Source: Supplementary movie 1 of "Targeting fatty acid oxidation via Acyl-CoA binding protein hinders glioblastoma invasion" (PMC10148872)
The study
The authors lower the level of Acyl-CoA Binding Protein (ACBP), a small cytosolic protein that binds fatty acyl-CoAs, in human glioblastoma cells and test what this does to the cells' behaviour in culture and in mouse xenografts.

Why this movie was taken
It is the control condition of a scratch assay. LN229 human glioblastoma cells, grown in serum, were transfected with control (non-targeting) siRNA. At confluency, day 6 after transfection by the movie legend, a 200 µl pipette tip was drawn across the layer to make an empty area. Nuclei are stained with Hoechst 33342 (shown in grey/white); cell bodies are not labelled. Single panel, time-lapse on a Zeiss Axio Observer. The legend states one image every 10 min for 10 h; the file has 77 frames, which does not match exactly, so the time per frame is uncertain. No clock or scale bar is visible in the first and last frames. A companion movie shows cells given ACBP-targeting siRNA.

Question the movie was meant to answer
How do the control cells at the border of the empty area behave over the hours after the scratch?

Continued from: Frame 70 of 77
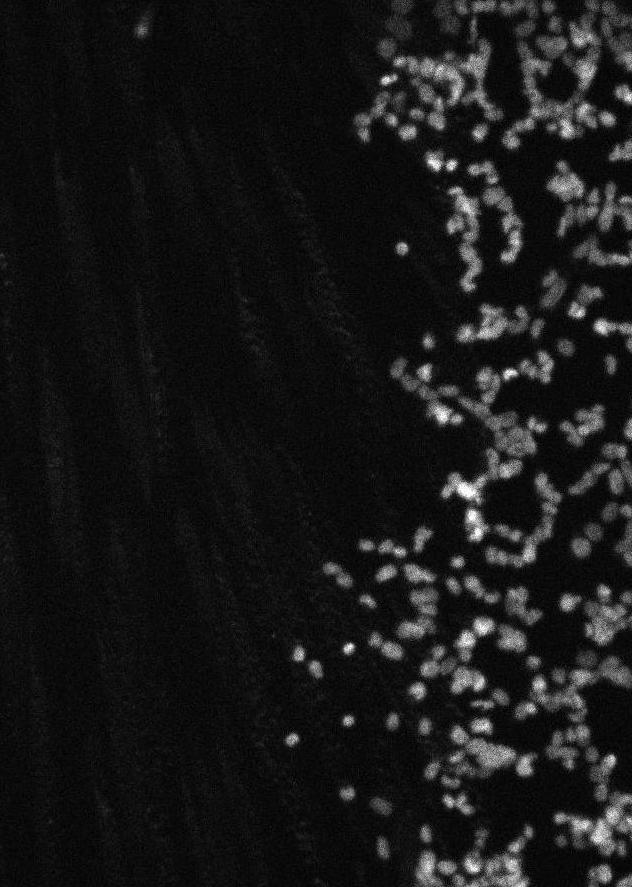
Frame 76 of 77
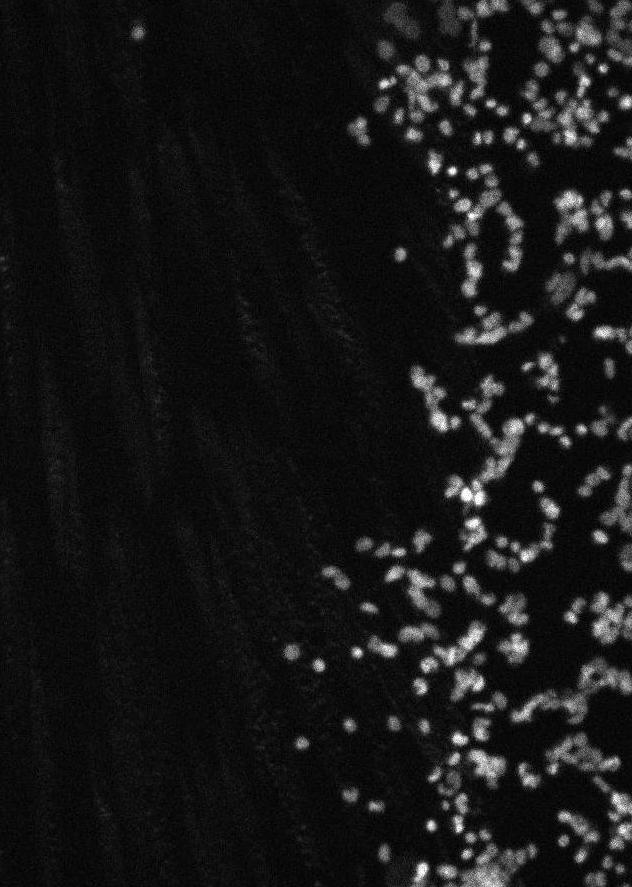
The collapse now reaches the nuclei within the strands, and the front no longer advances. Early on, the chain jutting out halfway down the border pulls back toward the layer by about a diameter, probably as its cells lose grip and contract. In the first step the condensed border nucleus, already faint, disappears, so that cell has probably rounded up and come off the coverslip rather than completed a visible division. Later, strands elsewhere become beaded: nuclei in the upper clump, then around the empty patch, turn smaller, rounder and brighter with dark spaces between them while largely keeping their places. This fits cells rounding up as their chromatin compacts, perhaps in early death; medium growing hyperosmotic by evaporation could also shrink nuclei. Earlier I inferred persisting cohesion, but these gaps could mean either broken contacts or merely smaller nuclei inside joined cells.

Isolated front nuclei, by now near their final size, mostly shift by less than a diameter, one of them back toward the layer. The foremost of the upper pair dims and broadens, so not every compaction is terminal, unless it has left focus. The wound remains largely open, and these late frames probably report failing cells more than normal migration.

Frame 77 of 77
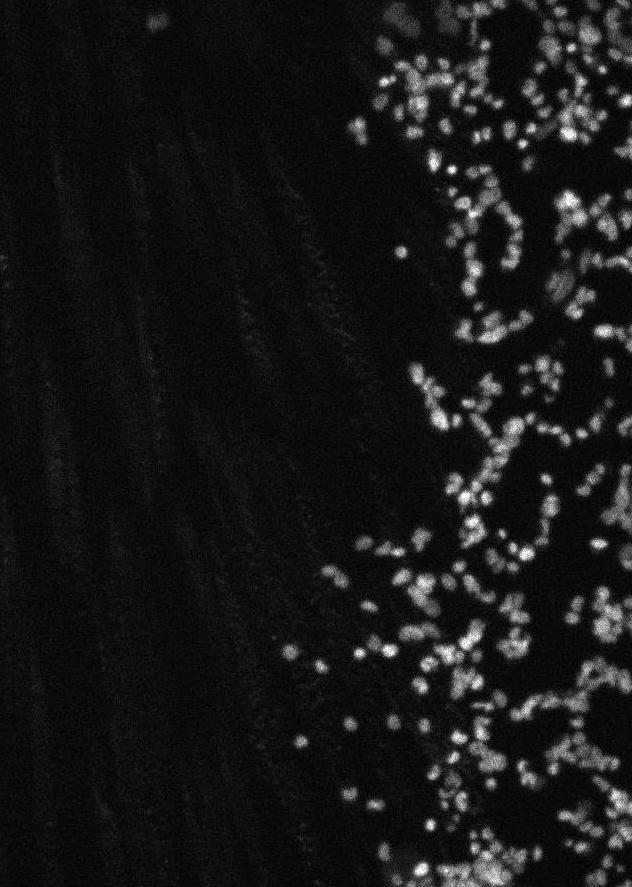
The front cells have stopped migrating, while cells in the strands still shift slightly and round up. Over this single interval the foremost nuclei stay within a fraction of a diameter of their places, as does the lone recess nucleus, so none is starting a new protrusion-and-pull cycle strong enough to carry its nucleus. Just behind the former trio, a bright, round nucleus now stands apart from a dimmer neighbour it had overlapped. The two were separate nuclei well before this overlap, so they are two cells moving apart as they contract, not a division. Small clusters around the patches also rearrange without closing them.

The isolated body far out in the gap jumps over a diameter and blurs, so it is probably floating or barely attached.

Overall, the control cells first advanced individually, with changing leaders, then stalled, partly retreated and contracted, leaving the wound open. Early frames are therefore the better guide to normal motility; whether light, medium or cell death caused the decline cannot be settled from nuclei alone.

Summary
LN229 cells at a wound have neighbours on one side only. In other cells this biases actin protrusion toward free space, while adhesion and myosin bring the nucleus along; only that last step shows here, through Hoechst. The interval is uncertain, so times assume 8–10 min per frame. Border nuclei moved outward within about half an hour (frame 4). By frame 15 (about 2 h) much of the border was advancing, by a median of about two nuclear diameters, and crowded nuclei had spread apart. By frame 36 (about 5–6 h) scattered cells led in the lower half, the foremost roughly ten nuclear diameters beyond the original border; elsewhere progress was smaller. Leaders changed and moved in bursts, and no clear division was seen, so migration and spreading probably explain the advance. By frame 56 (7–9 h) the border had gained a median of about five diameters and its pace had halved; by frame 63 (8–10 h) it had partly retreated. From about frame 61 empty patches opened in the layer and nuclei shrank together, isolated ones losing about 30% of their area by frame 77 (10–13 h) with unchanged total Hoechst signal, probably as cells contracted, lost volume or began dying.

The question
Border cells move into the empty area, but unevenly and individually, and they do not fill it; the opposite margin is out of view. Frames 4–46 show the advance: several lower cells separate from the border and change leaders, the outermost recess cells crawl from the start, and the upper clump starts later. Frames 46–63 show slowing, stalling and partial retreat; frames 63–77 show contraction with almost no further gain. The movie answers the question clearly for direction, manner and early onset, but only partly for rate and normal duration, because time and scale are uncertain, cytoplasmic fronts are unlabelled, and the decline may be stress. In the companion movie of cells given ACBP siRNA, the border gains only about a third as much by frame 56. That suggests slower migration, but it is one field per condition and its layer is sparser, so density could contribute.

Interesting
First, the layer breaks into strands and nuclei compact, even in isolated cells (frames 61–77). The companion layer stays spread to the end, with scattered bright nuclei, so if both were imaged alike, light alone is a poor explanation; crowded cells exhausting their medium, evaporation or death remain. Hyperosmotic medium can shrink living cells to about two-thirds of their volume (PMC6973338), and Hoechst toxicity depends on dose and light (PMC11468280). I am confident of the change, not its cause. Unilluminated and unstained fields, osmolality readings and a caspase or membrane-integrity reporter would separate these.

Second, leaders are temporary, and the foremost cell loses its outward bias once isolated (frames 21–56). Neighbour contact may steer protrusion; I am moderately sure of the pattern, but it rests on few cells. Tracking many nuclei with an actin or membrane label, and comparing isolated with contacted cells, would test it.

Third, a large, dim nucleus behind the recess persists from frame 1 to frame 77, staying broad while others shrink. Its total Hoechst signal is about two to three times that of typical neighbours, so it is dim because its DNA is spread out. It may belong to a polyploid, perhaps stress-resistant, cell, or one with replicated DNA; this is a guess from one nucleus, and overlap or focus could mislead. Confocal DNA-content measurement, membrane labelling and longer tracking would test it.

